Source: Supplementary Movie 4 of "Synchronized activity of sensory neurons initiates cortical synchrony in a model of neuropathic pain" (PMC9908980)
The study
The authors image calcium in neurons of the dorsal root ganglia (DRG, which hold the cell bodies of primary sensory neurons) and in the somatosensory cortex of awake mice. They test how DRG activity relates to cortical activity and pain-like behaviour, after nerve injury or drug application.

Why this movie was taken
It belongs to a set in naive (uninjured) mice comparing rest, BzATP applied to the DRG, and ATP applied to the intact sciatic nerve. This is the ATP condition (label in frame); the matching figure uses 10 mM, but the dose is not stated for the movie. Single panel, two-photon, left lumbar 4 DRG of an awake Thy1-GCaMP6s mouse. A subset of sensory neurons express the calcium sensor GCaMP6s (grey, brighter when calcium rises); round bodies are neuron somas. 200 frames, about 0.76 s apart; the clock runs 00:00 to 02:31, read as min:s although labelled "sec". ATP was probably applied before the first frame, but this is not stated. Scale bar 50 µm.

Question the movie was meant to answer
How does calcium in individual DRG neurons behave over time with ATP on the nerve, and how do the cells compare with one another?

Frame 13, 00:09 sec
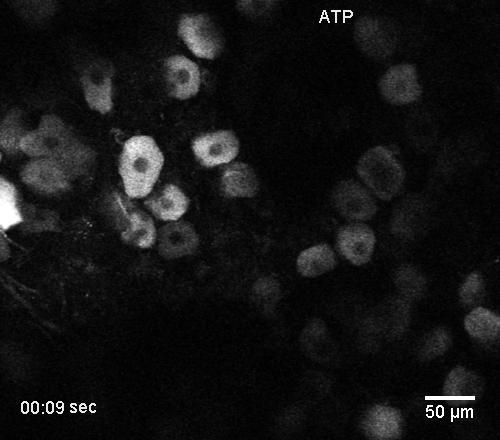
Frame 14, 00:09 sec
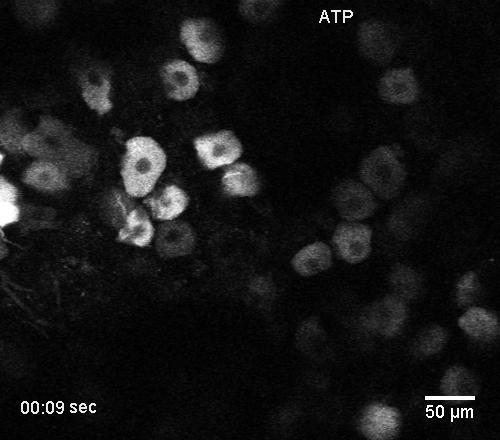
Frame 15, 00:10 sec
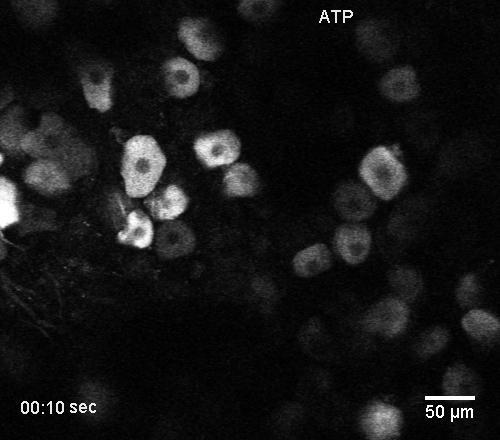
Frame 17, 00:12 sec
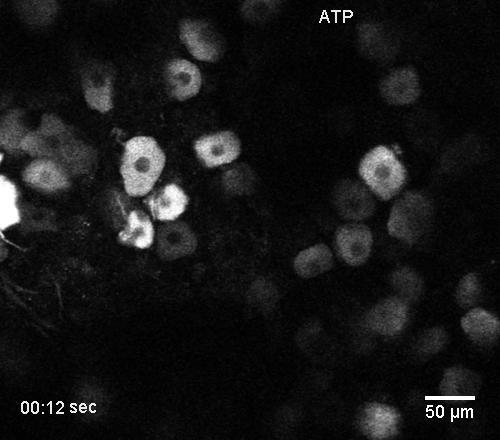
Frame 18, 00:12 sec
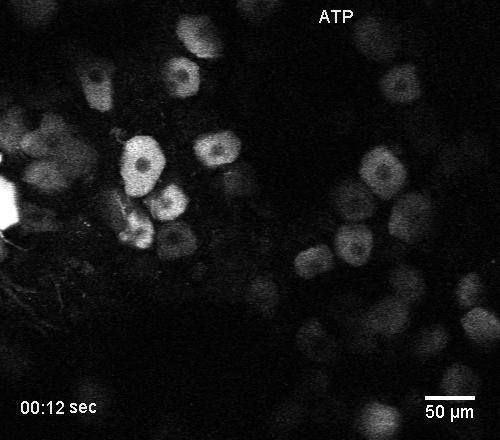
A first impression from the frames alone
Largely the same scattered set of neurons fires in three brief shared volleys with a similar order. Seen: calcium rises in much the same cells at about 00:09, 01:08 and 01:48, each time within a few seconds, with the oval neuron's partner early and the strong responder steep about a second later, while the large bright neuron and several touching cells stay nearly level. Known: DRG somas receive essentially no synapses, so shared timing needs a common peripheral drive or non-synaptic coupling. Inference: several responders are large, which suits myelinated movement or touch afferents better than small P2X3 nociceptors. ATP could excite mixed axons at the nerve, or evoke a limb movement that drives these afferents (an indirect loop). The repeated order looks like successive phases of one movement. Earlier notes report no shared volley in the resting recording of this field. Tissue shifts of about 2 to 6 µm accompany each volley, so the cause is open.

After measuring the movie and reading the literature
Sensory neurons flare together in a repeating order
In one mouse with ATP on its leg nerve, the same ten measured sensory neurons lit up together in all three bursts, in roughly the same early-to-late order over about two seconds; the tissue also shifted each time, but what caused the bursts was not tested.

The cause of these bursts is untested: there is no limb video, EMG, nerve block or reference channel. The available check on 'movement alone' went against it. Under BzATP, in the same field, 0 of 7 shift frames above 2 um recruited more than 4 of the 10 cells, and two smaller ATP shifts recruited none.

The observation itself holds. In an awake mouse with ATP on the intact sciatic nerve, field-wide calcium peaks begin near frames 13, 91 and 145. All 10 selected responders rise in all 3 volleys. Five of 7 comparison cells stay within 16%; the other two each rise in one volley only, one of them a drifting trace. Several-fold rises beside flat neighbours rule out simple refocusing for the strong cells. Participation is not identical: amplitudes vary and the partner cell also fires alone.

Order repeats coarsely. Onset ranks correlate between volleys at 0.54-0.94 across methods (permutation p = 0.0003). Partner and right-edge cells lead by over half a second, one right-hand cell trails by about 1.5 s, and 1 of 10 cells switches place. At 0.76 s per frame this means early, middle and late. The spread exceeds nerve conduction differences (established knowledge), so one shared spike does not explain it.

Tissue shifts of 2.4-5.4 um accompany 3 of 3 onsets and are the largest in the movie (p = 0.02). Yet 13 of 24 frames with shifts above 1 um lie outside volleys. The resting recording has no shift above 1 um and no volley, though its focal plane differs somewhat.

I favour, at about 0.45, discrete movements during ATP with afferents fired by ATP, movement or both. Direct axonal excitation with movement as a consequence is close behind at about 0.35. Frame time cannot say which came first. The claim that responders are large touch or muscle afferents is untested.

The source paper reports the synchrony: it titles the movie for it and plots it in Fig 6b,d,e. I found no onset order or movement test in the parts read; Supplementary Fig 5 was not viewed. The same group's papers excluded struggling, linked DRG activity to flinching, or used only sessions without hindlimb movement, so the confound is recognised. Vessel motion triggering clustered firing is known after nerve injury.

What remains new is small: a coarse repeated order and coincident tissue shift in three volleys from one animal. Faster imaging with limb video or EMG, repeated under neuromuscular block, would decide it.

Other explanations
1. ATP directly excites axons at the nerve and any movement is a consequence (closest to the paper's reading): about 0.35. For: volley absent at rest and not reproduced by 7 BzATP shift frames; P2X3 blocker reduces synchrony in SNI mice. Against: steady ATP does not by itself explain three brief events about 59 s and 40 s apart, nor second-scale lags.
2. Non-synaptic coupling inside the ganglion: about 0.08. For: some responders are neighbours. Against: responders spread over about 430 um while touching cells stay flat. Spread with distance was not formally tested.
3. Tissue or vessel motion in the ganglion directly fires neurons, as in PMC12140901: about 0.06. For: shift at 3 of 3 onsets. Against: the BzATP counts. Vessels are not visible here.
4. Refocusing artefact: about 0.02 for the strong cells. Against: 2-10-fold rises with flat neighbours, and shifts without brightness change at frames 40 and 189. It may contribute in weak cells (oval, top, upper-left).
5. Order due to cell differences in GCaMP kinetics: not excluded for sub-frame lags; unlikely for the right-group cell, which rises abruptly about 3 frames late in volley 1.
6. Repeated or spliced frames: no near-identical successive frames (minimum difference 3.8 grey levels), and peak ratios differ between volleys.
First reader's cell-type claim (large touch or muscle afferents): untested. Rough diameters of 36-49 um exist for 6 of 9 cells measured (3 merged), with no comparison to non-responders and no markers.

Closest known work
Nearest: PMC9908980, the source (opened by passages and figures): same volleys, reported as synchrony. Left as new: only the coarse repeated order (3 volleys, 10-15 cells) and the tissue shift at 3 of 3 onsets.
PMC6625980 (opened by passages): same group's awake DRG method; activity after formalin correlates with flinching (r = 0.71) over minutes; struggling segments excluded; respiration and heartbeat motion typically <2 um; cylinder less effective on limb movement. No onset order in the passages read.
PMC11058805 (opened by passages): hindlimb video taken; only sessions without hindlimb movement used for spontaneous activity. The confound is recognised.
PMC12140901 (opened by passages): clustered firing in nerve-injured DRG triggered by vessel movement via Piezo2. Differs: injury, adjacent cells, vessel motion.
PMC9330736 and PMC6709205: search openings only; BzATP and satellite glia; parvalbumin DRG calcium imaging.

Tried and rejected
Rigid registration found no shift above 0.7 um and seemed to refute the first reader's 2-6 um; cell-by-cell tracking showed line-wise distortion of that size. Upper-triad shifts up to 9 um were discarded as pull from a neighbouring responder. A first motion score barely tracked activity (rho 0.18) and was replaced by shifts agreed between separate non-responders; that change was made after seeing the first result, and onset frames were chosen by eye, so the p values (0.02, 0.015) are approximate and uncorrected. Onsets were recomputed with row correction and four thresholds. Automatic soma sizing failed for 3 merged cells. A search on ATP at the sciatic nerve gave nothing closer. Not run: order in the SNI clips, distance-dependent spread, responder versus non-responder size.

